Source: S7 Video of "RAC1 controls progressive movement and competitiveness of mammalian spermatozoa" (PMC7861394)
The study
The authors use computer-assisted sperm analysis (CASA), RAC1 inhibitors and mice carrying the t-haplotype (a variant region of chromosome 17) to test whether the small GTPase RAC1 has a role in how sperm swim.

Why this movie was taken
It is one of three representative recordings comparing genotypes: wild type (+/+), heterozygous (t/+) and homozygous (t/t). This one is t/t (tw5/tw32), cauda epididymal sperm in capacitating medium at 37°C, no drug mentioned. Single panel, 4x dark-field objective, no fluorescent marker: sperm are bright on a dark background. Coloured marks are tracks of the sperm heads drawn by the CASA software: blue, progressive; green, motile but less progressive; red, immotile; yellow, late tracks (begun after the first 10 frames, not analysed). Tracks seem to be already drawn in the first frame, so they may not grow with time. The blue rectangle is not explained; the logo is the instrument maker's. By the methods, 90 frames at 60 per second, 1.5 s in all. No clock or scale bar.

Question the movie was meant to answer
How do sperm of this genotype move, and how many move and progress?

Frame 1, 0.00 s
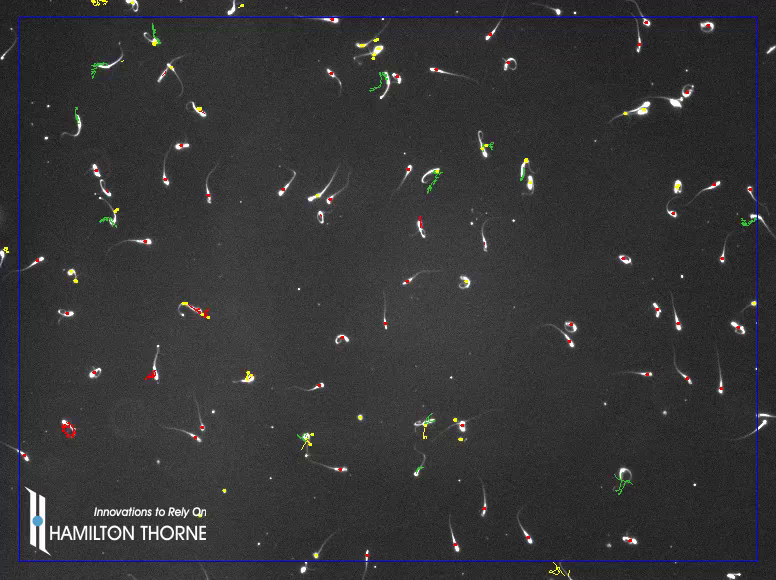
These are mouse sperm from a t/t male, taken from the cauda epididymis, where sperm are stored and normally already able to swim. Each has a head carrying the DNA, a mitochondria-packed midpiece, and a long flagellum whose axonemal dyneins burn ATP to slide microtubules and bend the tail. In capacitating medium, bicarbonate and calcium normally raise cAMP-PKA signalling and sustain a vigorous beat; to progress, bends must travel down the tail and the head's side-to-side swings must average into a forward path. From other work, t-haplotype distorter genes disturb Rho-family signalling in developing sperm, and in t/t males both homologues carry distorters, causing sterility. The experiment asks whether this genotype, with RAC1 probably misregulated, spoils the beat.

The tracks, apparently drawn for the whole recording, already suggest a severe defect. Most sperm are scored immotile, their head tracks mere dots beside straight, gently curved or looped tails. A few scored immotile still have scribbled tracks, suggesting twitching or drift. Roughly a dozen are motile, but their heads trace short, dense zigzags, so these flagella probably still beat without turning it into net advance. I see no progressive track. A still frame cannot show beating, or tell dead cells from live, quiescent ones.

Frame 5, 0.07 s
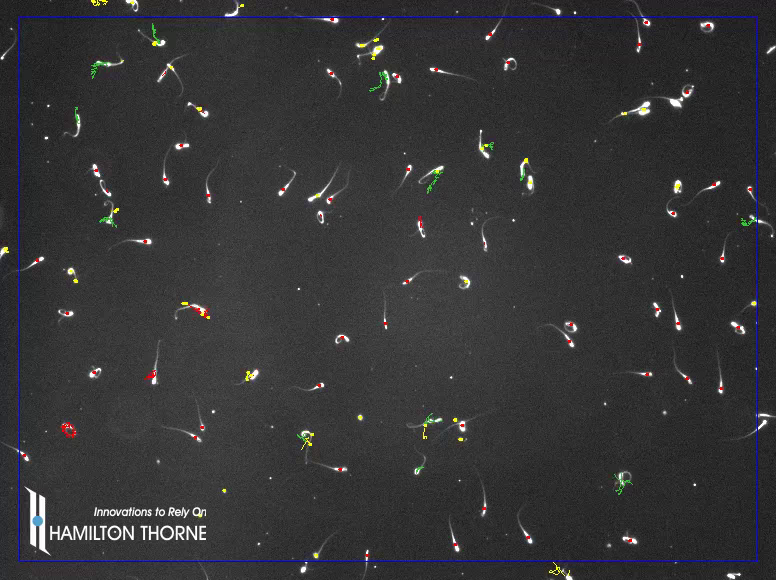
A minority of these sperm are alive and bending their flagella, but almost none of that work moves the cell. In 67 ms, one motile sperm opens a folded tail nearly straight and another extends a looped one, while their heads barely leave their starting places. Dynein-driven sliding is therefore still producing bends. Mouse sperm typically beat at several to about 15 Hz, so this is probably only part of a beat, too short to judge rhythm or symmetry.

Two sperm scored immotile with scribbled tracks also change tail shape: one unrolls a hooked tail into an arch, the other straightens and swings its head slightly. This favours weak beating over the drift I suggested earlier, so "immotile" does not always mean a silent axoneme.

Most other sperm keep exactly the same tail curve and position, arguing against bulk flow. Their axonemes are either inactive or locked; dark-field cannot say whether they lack ATP, lack signalling or are dead.

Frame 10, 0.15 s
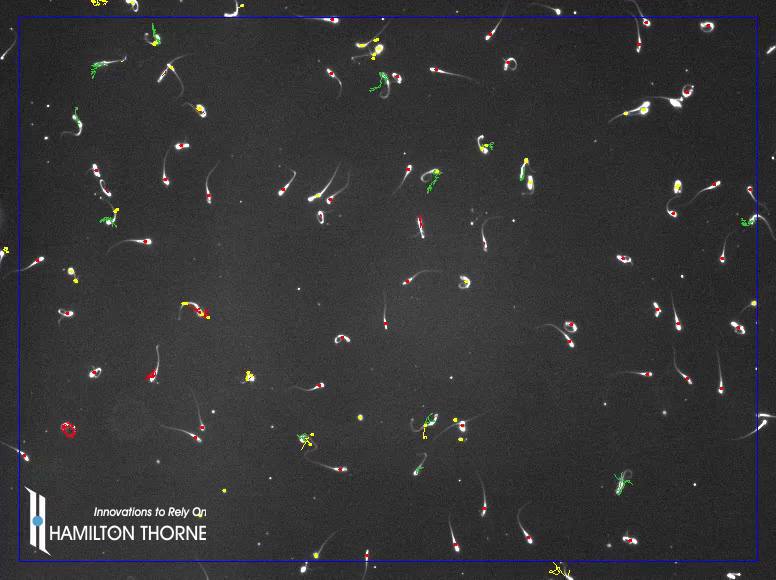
The motile sperm are still bending their flagella, but the bends mostly turn the cell in place instead of driving it forward. One sperm with an almost straight tail curls steadily into a hook over about 80 ms, another widens a tight fold into an open hook, and a third pivots its head as its tail changes from a drawn-out wave to a J. Their heads swing but stay within their own short tracks. These deep, one-sided curves could mean that dynein sliding dominates on one side of the axoneme for too long, or that the cell is loosely tethered to the glass near its head and can only pivot, as mouse sperm often do in other work [PMC4354980]. With less than a full cycle clearly visible, I cannot yet separate a slow beat from an asymmetric one.

The sperm scored immotile that had straightened its tail now curves it again as its head shifts, strengthening the case for weak beating. Most others keep their tail shape, so their axonemes remain silent.

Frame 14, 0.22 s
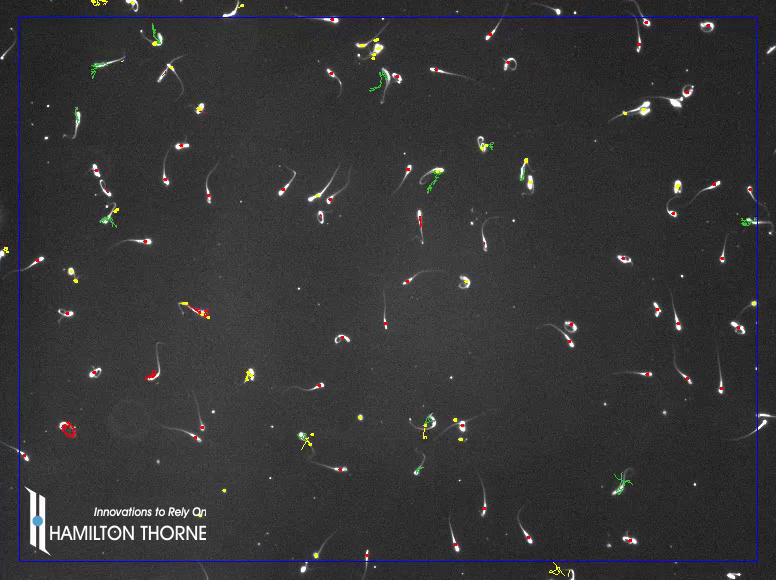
The beating sperm are now relaxing their deep bends, so their dynein activity can switch off or change sides rather than staying locked in one curve. Near the left edge, a motile sperm opens its hooked tail until only the tip is bent, and one at the right edge flattens its arch in the same way. The curve that remains lies near the tail end, suggesting that bends still travel along the flagellum. This weakens my idea of sliding stuck on one side, though a slow or lopsided beat remains possible.

The heads still gain little ground. One sperm scored immotile lengthens along its axis as its folded tail opens, its head advancing only slightly within its track. Another straightens its arched tail to a hooked tip, while a third curves more deeply, so the cells beat out of step, each under its own control. A tightly coiled sperm shifts around its ring-shaped track, probably turning on the spot. Most others keep their shape.

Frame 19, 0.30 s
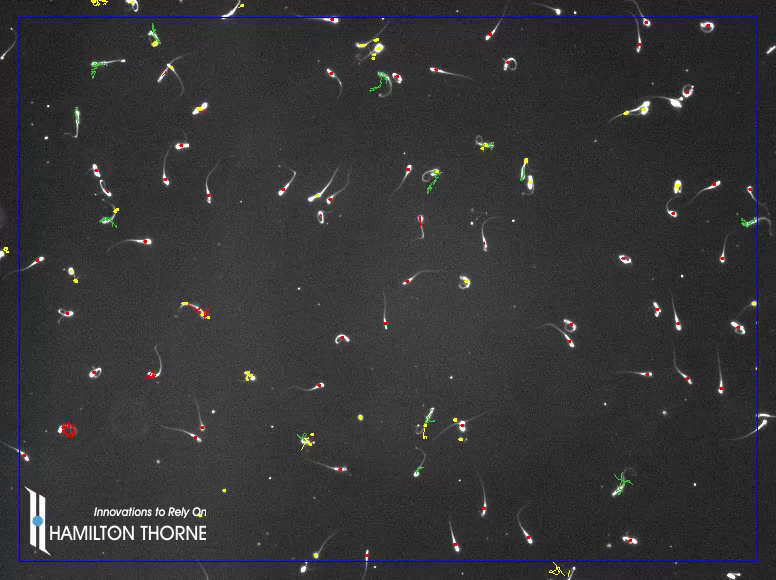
The beating sperm now rebuild the bends they had just relaxed, so their axonemes are cycling, but each return stroke seems to cancel what the last one gained. The sperm scored immotile with a straight, line-like track had a nearly straight tail; its head now slips back along that line as the tail hooks at its end. The motile sperm at the right edge, flattened a moment ago, arched again toward the same side by about 0.28 s. Its previous arch came about 0.12 s earlier, which gives roughly 8 Hz from one cycle, close to the 8.7 Hz average of other mouse sperm in bicarbonate medium [PMC4354980]. Renewed same-side bending favours a lopsided beat over the locked one I first considered.

Another motile sperm, below centre, unfolds from a tight C to nearly straight, leaving a hook at the tail end. Its head swings through a wide arc yet stays within its short track, so the stroke mainly reorients the cell; a tail stuck to glass could do the same. The coiled sperm keeps turning around its ring, and most others stay still.

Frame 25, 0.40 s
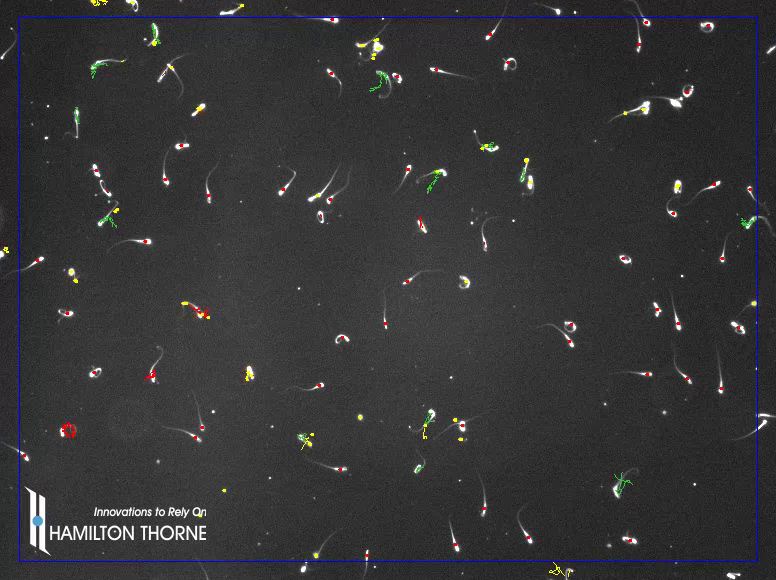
Bends are still forming and relaxing along the beating flagella, and the stroke continues to swing the head instead of carrying the cell forward. The motile sperm below centre shows this best: its tail-end hook straightens while a sharp new bend appears just behind the head. That fits bends starting near the head and travelling tailward, so its dyneins probably still switch in sequence.

Other cells are at different phases. The motile sperm above centre opens its curled tail into a broad arch and its head swings outward, and a neighbour unrolls a looped tail almost straight. Meanwhile the sperm with the line-like track, scored immotile, slips further back as its hooked tail folds until little of it shows, though some may have tilted out of focus. Such deep folding probably wastes thrust on reversing and turning, but adhesion to the glass remains possible. Most other sperm keep their shapes, so the silent majority has not been recruited.

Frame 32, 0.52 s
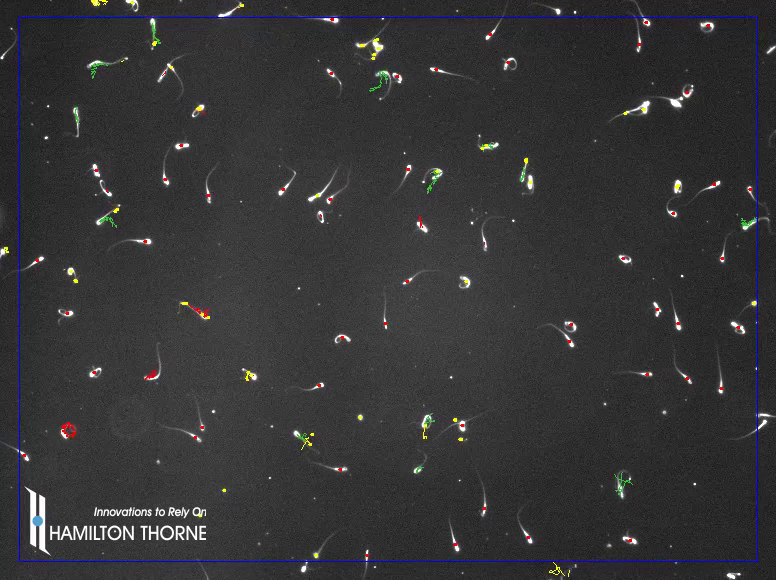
The beating sperm are starting new bends behind the head as old ones fade near the tail tip, so their axonemes can still renew the beat. The clearest case is a sperm scored immotile in the lower left, with a scribbled track: its wavy, tip-hooked tail straightens while a deep bend builds just behind the head, swinging the head sideways. That is a working flagellum beneath an "immotile" score.

In the motile sperm below centre, the bend that had appeared behind the head deepens over about 0.1 s until the tail folds against the cell. It was also tightly folded about 0.3 s ago, which suggests a beat nearer 3 Hz, slower than the right-edge sperm at about 8 Hz. Deep bending at low frequency probably spends the stroke on turning.

Two other beaters have stalled. The sperm with the line-like track stays folded and motionless from about 0.45 s, and a late-tracked sperm in the upper left, beating until about 0.4 s, is now closed into a small, nearly still loop. An axoneme can therefore stop while fully bent; the cause, whether a failed dynein switch, spent ATP or adhesion, is not visible. Most others remain still.

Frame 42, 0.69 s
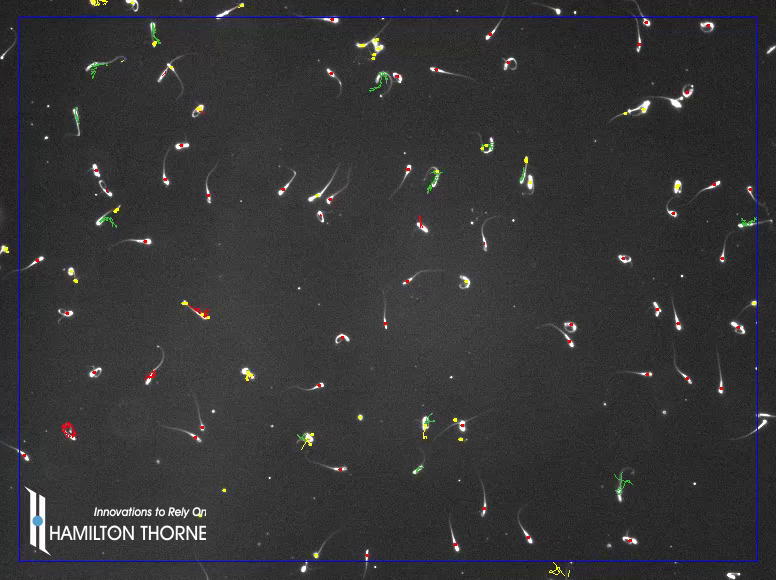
Bends do travel from head to tail in these sperm, so dynein sliding is being switched in sequence along the axoneme. In the lower-left cell scored immotile, the deep bend behind the head moves back and becomes a hook near the tail tip within about 0.09 s. The front of the tail straightens and the head swings round, but then the hook lingers for about 0.08 s. That pause suggests the next switch in dynein activity is slow, which would lower beat frequency and leave the stroke lopsided. The head ends within its own short track, so the wave yields mostly rotation, unless contact with the glass holds the cell.

The motile sperm below centre has stopped in the bent state: from about 0.57 s it holds its fold without visible movement, like the two sperm that stalled before it. The motile sperm at the right edge now shows only shallow bends along a nearly straight tail, one above centre curls from an open shape into a U, and one in the lower right unfolds until its tail ends in a hook. None travels away. Most other sperm still hold their shapes, so the cell-to-cell difference persists.

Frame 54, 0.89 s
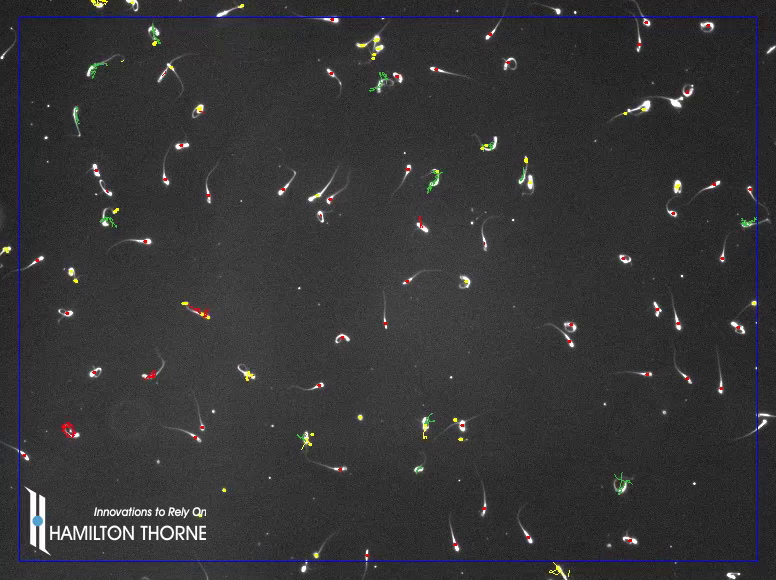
At least one of these axonemes beats rhythmically at a near-normal rate, so slow switching cannot explain the poor progress of every cell. The motile sperm nearest the left edge, level with the upper-middle rows, repeats its bending about every 0.10 s, close to 10 Hz, but the bends are now shallow. Its body curved to one side at the start; it is now nearly straight and begins to curve the other way. Perhaps the cell is slowly rolling, since a flat beat looks straight when seen edge-on, or dynein activity is shifting to the other side. In normal mouse sperm, rolling in step with the beat averages an asymmetric stroke into a straight path [PMC4354980], so a roll this slow would leave the asymmetry uncorrected.

Other cells are slower. The lower-right motile sperm closes from its hooked shape into a U by about 0.79 s and holds it for some 0.1 s. The lower-left sperm scored immotile bends behind the head near 0.75 s and again near 0.88 s, sooner than before, so its rhythm is uneven. The motile sperm below centre stays folded and still, as do most others.

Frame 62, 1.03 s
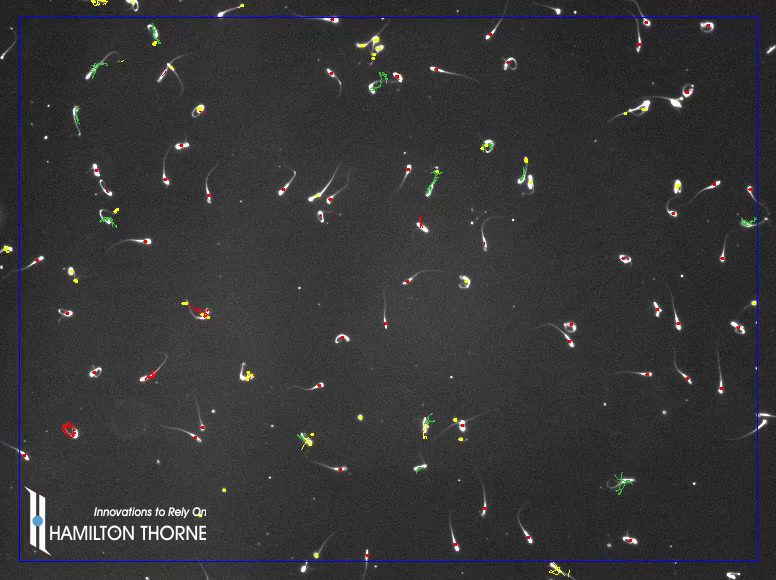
The beating sperm repeat their cycles without advancing, and some now bend toward the side opposite to where they began. A second sperm scored immotile with a scribbled track, left of centre, shows this best: it arched one way early on, then lay nearly straight for about 0.4 s, and now curls its head end sharply the other way. The motile sperm nearest the left edge, still near 10 Hz, also hooks its head end opposite to its first bends. A slow roll of the beat plane would explain both, but so would a change in the dominant side of dynein sliding.

In the lower-left sperm scored immotile, the bend behind the head again moves tailward, becoming a tip hook by 0.94 s as the head swings round, then slowly relaxes. It bent this way near 0.52, 0.75 and 0.88 s, so its gaps vary from about 0.13 to 0.23 s. The lower-right U-shaped sperm straightens and swings its head outward without leaving its track.

A looped sperm with a late track unfolds and then bends into an L; it is clearly active but not analysed, so the software probably undercounts beating cells. The line-track and below-centre sperm stay folded, and most others stay still.

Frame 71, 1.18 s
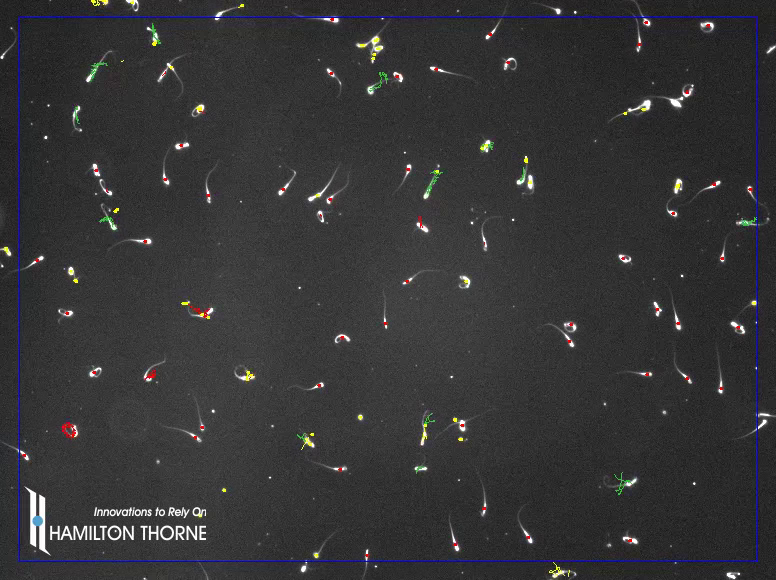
A stalled axoneme can restart. The motile sperm below centre, folded and motionless for about half a second, opens nearly straight from about 1.08 s and pushes its head out. Its fold was therefore a reversible stop rather than lasting damage, perhaps a dynein switch that failed for a time or a tail that stuck and came free.

The active sperm with a late track curls its tail over by about 1.07 s, opens into a J by 1.12 s and curls the same way again by 1.17 s. That repeat of about 0.1 s would mean roughly 10 Hz, though from one cycle only. Its dyneins can evidently switch quickly, but the bending is one-sided and its head stays put, so asymmetry or adhesion to the glass limits it more than speed does.

The lower-left sperm scored immotile builds a bend behind the head again, about 0.3 s after the last, a longer gap than its previous ones. The scribbled sperm left of centre uncurls its head end by about 1.08 s and bends it the same way again. Another near the left edge unfolds, swinging its head round, but does not swim off. Most other axonemes stay silent.

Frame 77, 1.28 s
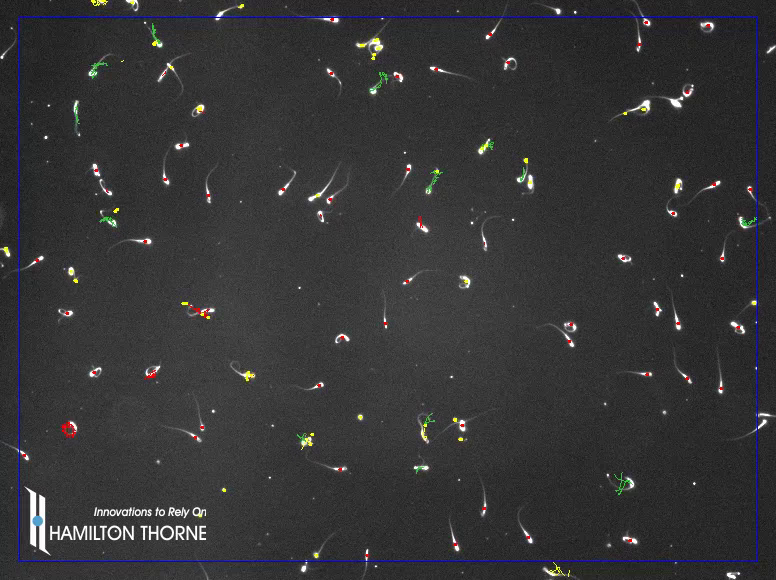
Several beating sperm now rebuild bends they had just released, completing another cycle that again turns them more than it carries them. The lower-right motile sperm closes from extended into a U by about 1.23 s. It last closed this way near 0.79 s, so it beats at only just over 2 Hz, the slowest rhythm I have estimated here.

The lower-left sperm scored immotile bends too far: over about 0.1 s the bend behind its head deepens until the cell folds from an open hook into a compact loop, much like the sperm that folded before stalling. The scribbled sperm left of centre curls its head end and swings it out again, a second working axoneme under an immotile score.

The active sperm with a late track opens by about 1.23 s but has not clearly curled shut again, so 10 Hz looks too fast for a steady rhythm. The motile sperm near the left edge extends while the right-edge one curves again, so cells stay out of step. The right-edge sperm now curves opposite to its early arches, a third cell to turn its bend over. Most others are unchanged; poor energy supply, signalling or axoneme assembly all remain possible.

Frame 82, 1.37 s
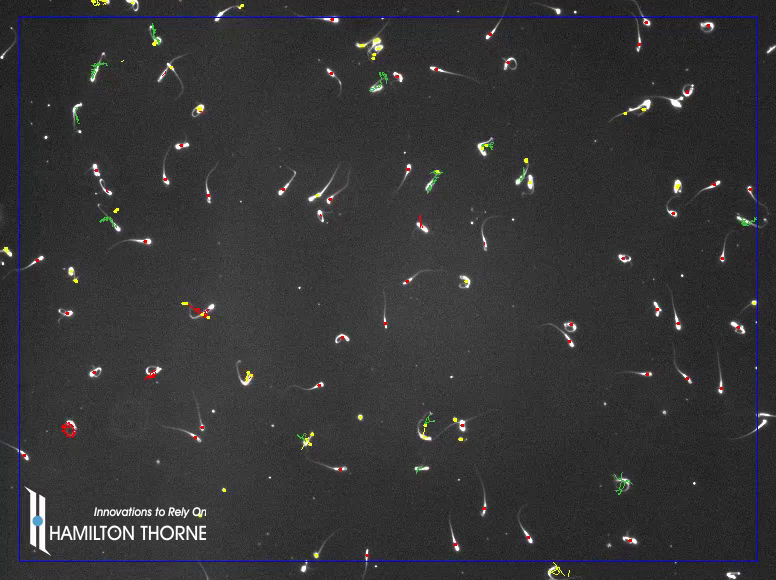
The beating axonemes are still launching new waves, so near the end of the recording most of these sperm fail to advance without having stopped working. In the lower-left sperm with a late track, the tail-end hook partly opens as a sharp bend forms behind the head by about 1.33 s. By contrast, the lower-left sperm scored immotile stays in its compact loop and hardly moves, so its beat may be stalling in the bent state.

The lower-right motile sperm stays curled after closing near 1.23 s, as it did after its previous closure. Its slow rhythm therefore probably includes a long hold in the bent state, perhaps because dynein switching is delayed. The motile sperm nearest the left edge instead goes from extended to hooked within about 30 ms, again toward the side opposite to its first bends.

Another left-hand motile sperm unfolds nearly straight and its head swings outward, while the one below centre arches again. Neither leaves its track, so lopsided bending or adhesion still fits. Most other axonemes stay silent.

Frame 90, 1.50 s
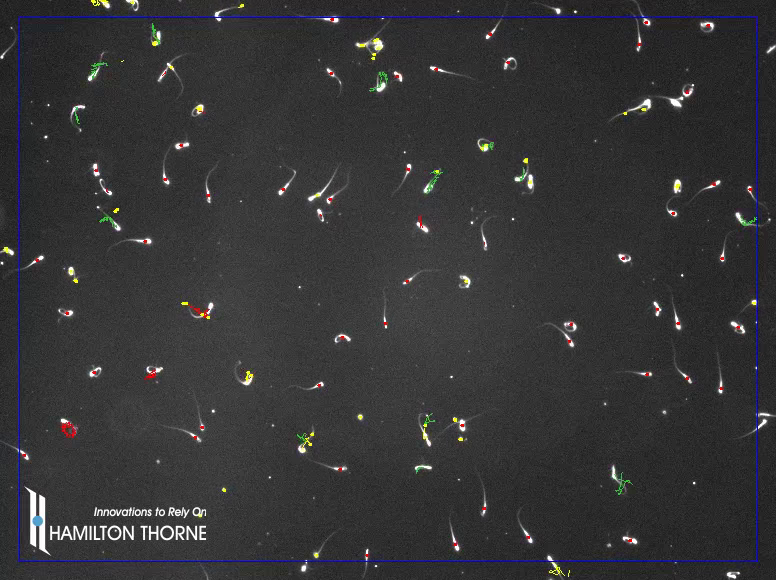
The recording ends with most of the beating sperm still reversing their bends and still not progressing, so failing thrust, more than a stopped motor, limits this minority. The lower-right motile sperm releases its U after about 0.2 s and swings its head outward to the edge of its track: a delayed but reversible dynein switch. The one below centre straightens from its arch, leaving a hook at the tail end.

The lower-left sperm with a late track curls near 1.39 s, reopens to a J and starts curling again by 1.48 s. Its gaps between curls have been about 0.10, 0.23 and 0.10 s, so its axoneme can switch fast but does not keep a steady rhythm.

The lower-left sperm scored immotile stays folded in its loop, and its movement fades to the level of the silent cells. The coiled sperm, also scored immotile, has now carried its head through about one full turn of its ring, so that axoneme has been working throughout.

Most sperm never moved. Silent axonemes, stalled folds and lopsided or tethered beaters explain the poor motility here, but only comparison and inhibitor data can implicate RAC1.

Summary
A mouse sperm swims when axonemal dyneins, burning ATP, slide microtubules in sequence, sending bends from head to tail. Net advance requires the head's swings to average into a forward path. In these t/t sperm, most axonemes stayed silent: their tail curves and positions are nearly the same at 0.00 and 1.50 s. In the minority that beat, dynein switching is at least partly coordinated: the lower-left sperm scored immotile passed a bend from behind its head to its tail tip between 0.52 and 0.69 s. Rhythms differ: just over 2 Hz in the lower-right sperm, an uneven 3–8 Hz in the lower-left one, about 8 Hz at the right edge and 9–10 Hz near the left edge, the last two near the 8.7 Hz average of other mouse sperm in bicarbonate medium [PMC4354980]. Some axonemes stalled while folded: the line-track sperm from about 0.45 s, the lower-left one after about 1.27 s, and one below centre from 0.57 s until it reopened near 1.08 s. Bends were deep and often one-sided, so heads pivoted without travelling. Lopsided beating, too little rolling or tethering to the glass could all explain this.

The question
Most t/t sperm here do not move, and those that do mainly pivot in place. Thirteen carry motile, less progressive tracks, about 55 are scored immotile, and none is progressive; late tracks are excluded. The tracks of the motile heads span only about a third of a visible sperm length. In the companion recordings, roughly 20 progressive tracks appear in the +/+ field and 18 in the t/+ field, many longer than a whole sperm. The movie answers the descriptive question clearly for this field, and the contrast runs the expected way across genotypes. It is still one 1.5 s field per genotype and cannot itself implicate RAC1.

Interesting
1. Four sperm scored immotile bend: the lower-left one, a scribbled one left of centre, the line-track one until 0.45 s, and a coiled one whose head makes about one full turn in 1.5 s. Head tracking underestimates living axonemes. I am confident they bend. Flagellar tracing with a viability dye would show how common this is.

2. Three sperm (near left edge, right edge, left of centre) curve one way early, look nearly straight in between, and curve the opposite way by about 1.0–1.2 s. This may be a slow roll, seen edge-on midway, or a switch in the dominant side of sliding. In normal mouse sperm, rolling in step with the beat averages an asymmetric stroke into a straight path [PMC4354980], so rare rolling would leave these cells turning. The change is clear, the cause a guess; three-dimensional high-speed imaging would decide.

3. Some beaters stalled in folds or loops, and many silent sperm are also looped. Fixed loops might therefore be arrested beats, though osmotic swelling, axonemal damage or adhesion could also make them. One fold reopened, so at least some stops are reversible. Viability staining, calcium imaging, reactivation with ATP and non-stick surfaces would help.

